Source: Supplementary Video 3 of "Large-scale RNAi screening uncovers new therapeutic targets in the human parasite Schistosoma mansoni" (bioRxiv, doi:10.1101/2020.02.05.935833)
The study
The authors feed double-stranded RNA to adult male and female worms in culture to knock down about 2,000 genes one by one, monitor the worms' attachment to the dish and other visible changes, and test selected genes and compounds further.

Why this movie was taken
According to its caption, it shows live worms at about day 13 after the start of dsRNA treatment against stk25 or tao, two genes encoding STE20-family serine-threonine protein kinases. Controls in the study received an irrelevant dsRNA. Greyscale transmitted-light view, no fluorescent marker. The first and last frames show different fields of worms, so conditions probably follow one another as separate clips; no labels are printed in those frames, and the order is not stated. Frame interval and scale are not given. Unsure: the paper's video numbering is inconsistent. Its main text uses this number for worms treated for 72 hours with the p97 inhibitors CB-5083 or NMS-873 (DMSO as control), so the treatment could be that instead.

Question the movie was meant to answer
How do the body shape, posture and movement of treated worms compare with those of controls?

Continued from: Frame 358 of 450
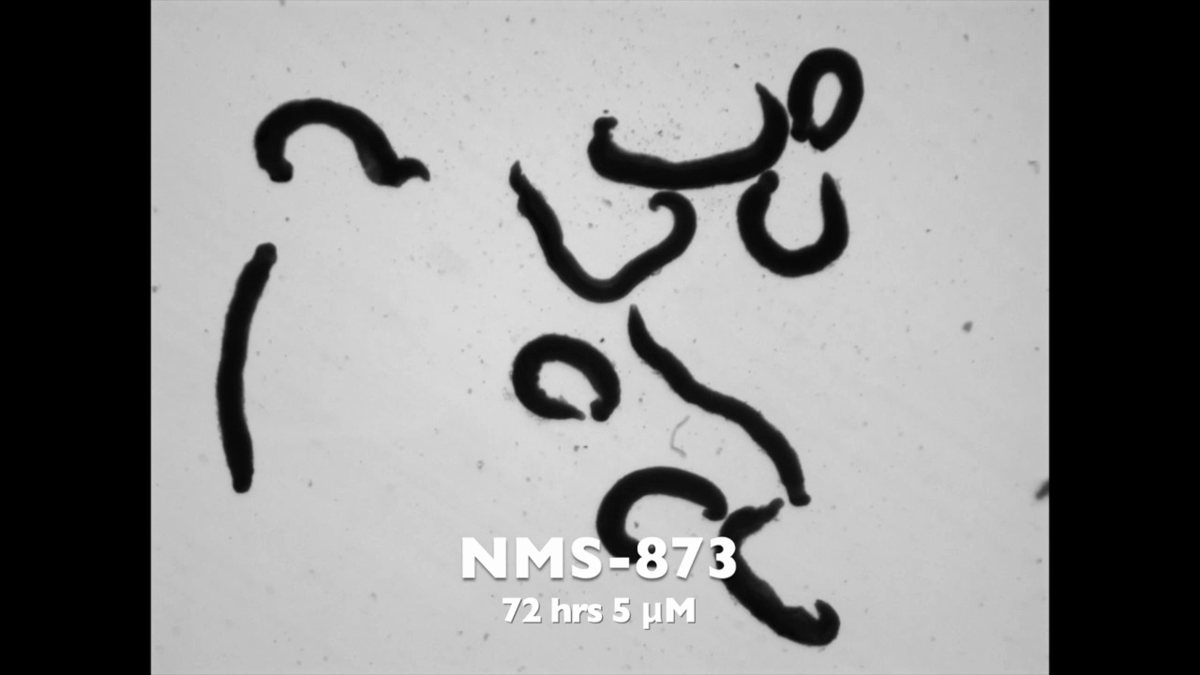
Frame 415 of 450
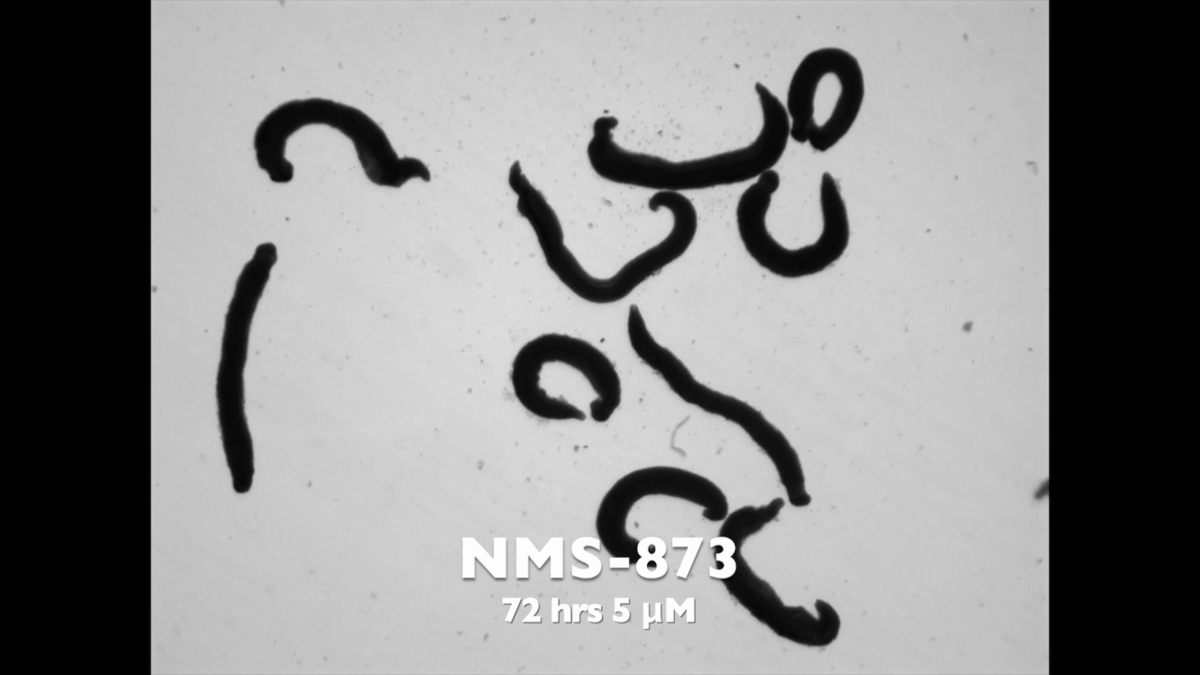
The NMS-873 worms still generate no visible movement. Every loop and wavy trunk keeps its curvature, and the tapered forebodies and hooked ends, thin parts that little muscle force could bend, stay fixed. No worm shows the independent, staggered bouts seen in DMSO, so a shared rest is an increasingly poor explanation, assuming similar playback speed. Loss of neuromuscular function or of viability is more likely.

The bends persist without tightening or relaxing, so they need not reflect ongoing muscle activity: worms could have stiffened or died in different postures, some curled and some straight. The roughened margins also hold their outline, so the surface damage is not visibly advancing here. If p97 inhibition is the cause, protein-clearance failure probably harmed several tissues during the preceding 72 hours, and this clip samples only the outcome. Because the two drugs were used at different doses, the similar stillness says nothing about their relative potency.

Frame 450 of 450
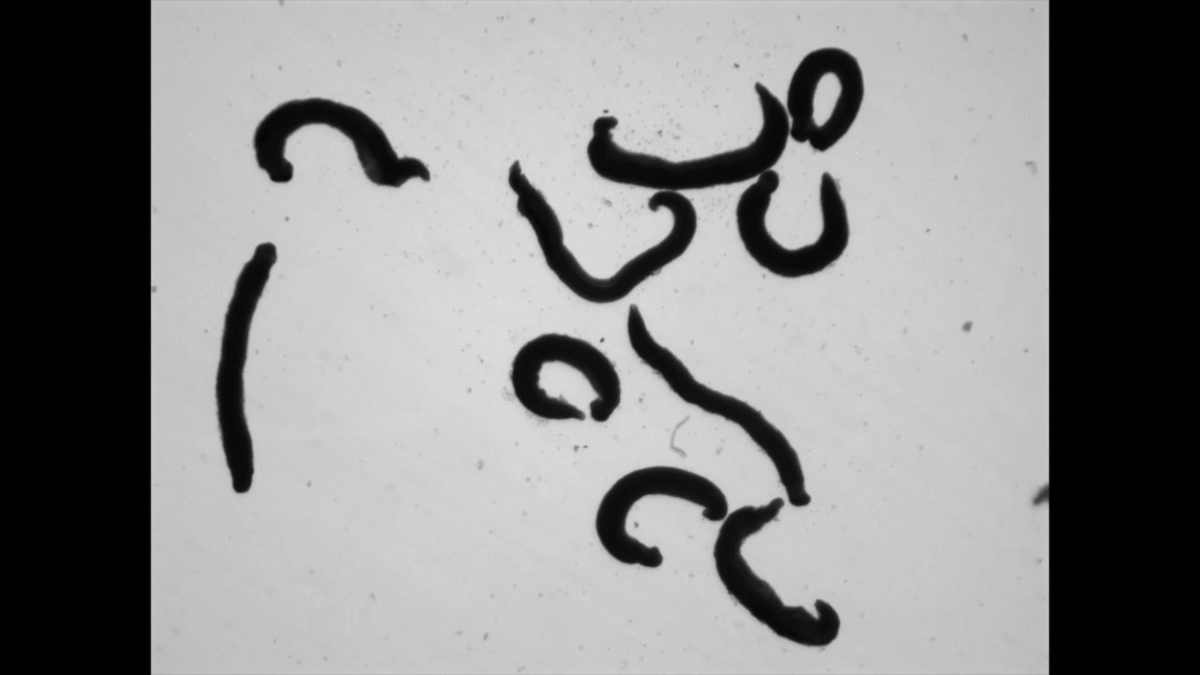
The NMS-873 worms stay motionless to the end: none of the ten bends, lengthens or swings its forebody. The C-shaped worm whose lower end was hidden by the label can now be seen whole, and it is as fixed as the rest. This clip has now run as many frames as the DMSO one, so if playback speeds match, both p97 inhibitors leave worms without visible active movement over a full observation in which controls moved repeatedly.

Loss of p97 function probably lets ubiquitylated proteins build up until muscle, nerve and tegument fail together, which would explain stillness alongside roughened margins. That chain is inferred, since nothing here reports protein clearance. The authors' caption scores both treatments as lethal with tegument damage, and nothing in these frames argues against it, but the clip itself cannot prove death over deep paralysis. Nor does it show whether these worms still grip the dish, because a detached worm would also lie still in undisturbed medium. Drug washout or a viability assay could help separate these outcomes.

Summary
Adult *S. mansoni* move when nerves drive circular and longitudinal muscle around an incompressible body, while the suckers grip and a living tegument covers the surface. Labels show three 72-hour treatments, timed here by frame number because the frame interval is unknown.

In DMSO (frames 1–150), two probable pairs and an unpaired male moved in staggered bouts. Trunks bent, shortened and lengthened (the unpaired male's by about a tenth), and forebodies swung about the ventral sucker region, which shifted little in most bouts and was probably anchored.

With 1 µM CB-5083 (151–300), about ten worms held straight, wavy, C-shaped or spiral postures without active movement, some with wisps on their margins and one with a female looped largely outside the male. A few slid by less than a tenth of a body width, as did loose particles, which is probably passive drift. With 5 µM NMS-873 (301–450), ten worms were similarly still and opaque.

p97 normally extracts ubiquitylated proteins for degradation. Its inhibition probably overloads protein clearance and injures muscle, nerve and tegument together, although the movie reports only the outcome.

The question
For p97 inhibition the movie answers clearly on movement and partly on shape and posture. DMSO worms change posture between frames 1 and 150, whereas CB-5083 worms (151–300) and NMS-873 worms (301–450) keep theirs, if playback speeds match. Treated worms are often tightly curled, with blunt or shortened forebodies and rough margins (frames 265, 301), but some stay straight or tapered, so posture varies more than motility. Only three control bodies are shown. The authors' caption for these doses calls the worms dead with tegument damage; stillness here fits that but cannot by itself exclude paralysis, and attachment is not tested. The movie says nothing about stk25 or tao RNAi, which the paper labels in another movie. Those worms have short, thick, mostly straight trunks and clear forebodies, which still move after tao RNAi, a different state from the fixed, opaque bodies here.

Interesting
First, about 60 probable eggs surround the DMSO worms (frame 1), but few egg-like bodies lie near either treated group (151, 301). p97 inhibition may stop egg production before or alongside movement. Confidence is low, because females need continuous pairing to lay (PMC6505934), and the DMSO clip of the paper's compound movie, whose pale worms look unpaired, also shows few eggs. Daily egg counts per pair and ovary and vitellaria staining would test it.

Second, treated forebodies are dark and often stubby, passing about 13–31% of background light against 55–69% in controls. Neither an enclosed female nor background brightness, which differs by only about 4%, explains this, so tissue has probably contracted or condensed. Confidence is moderate. It need not be specific to p97: the paper's praziquantel-treated worms are also dark and curved. Histology and ubiquitin staining over time would help.

Third, motionless worms are frozen in both curled and straight postures. Some muscle may lock in contracture while other worms fail relaxed, or death may simply preserve posture. Confidence is high for the mixed postures and low for the cause. Earlier time-lapse, ATP viability assays, drug washout and direct muscle stimulation could distinguish these. NMS-873 also impairs mitochondrial respiration independently of p97 in human cells (PMC9024726), so p97 knockdown would be a cleaner test of target.

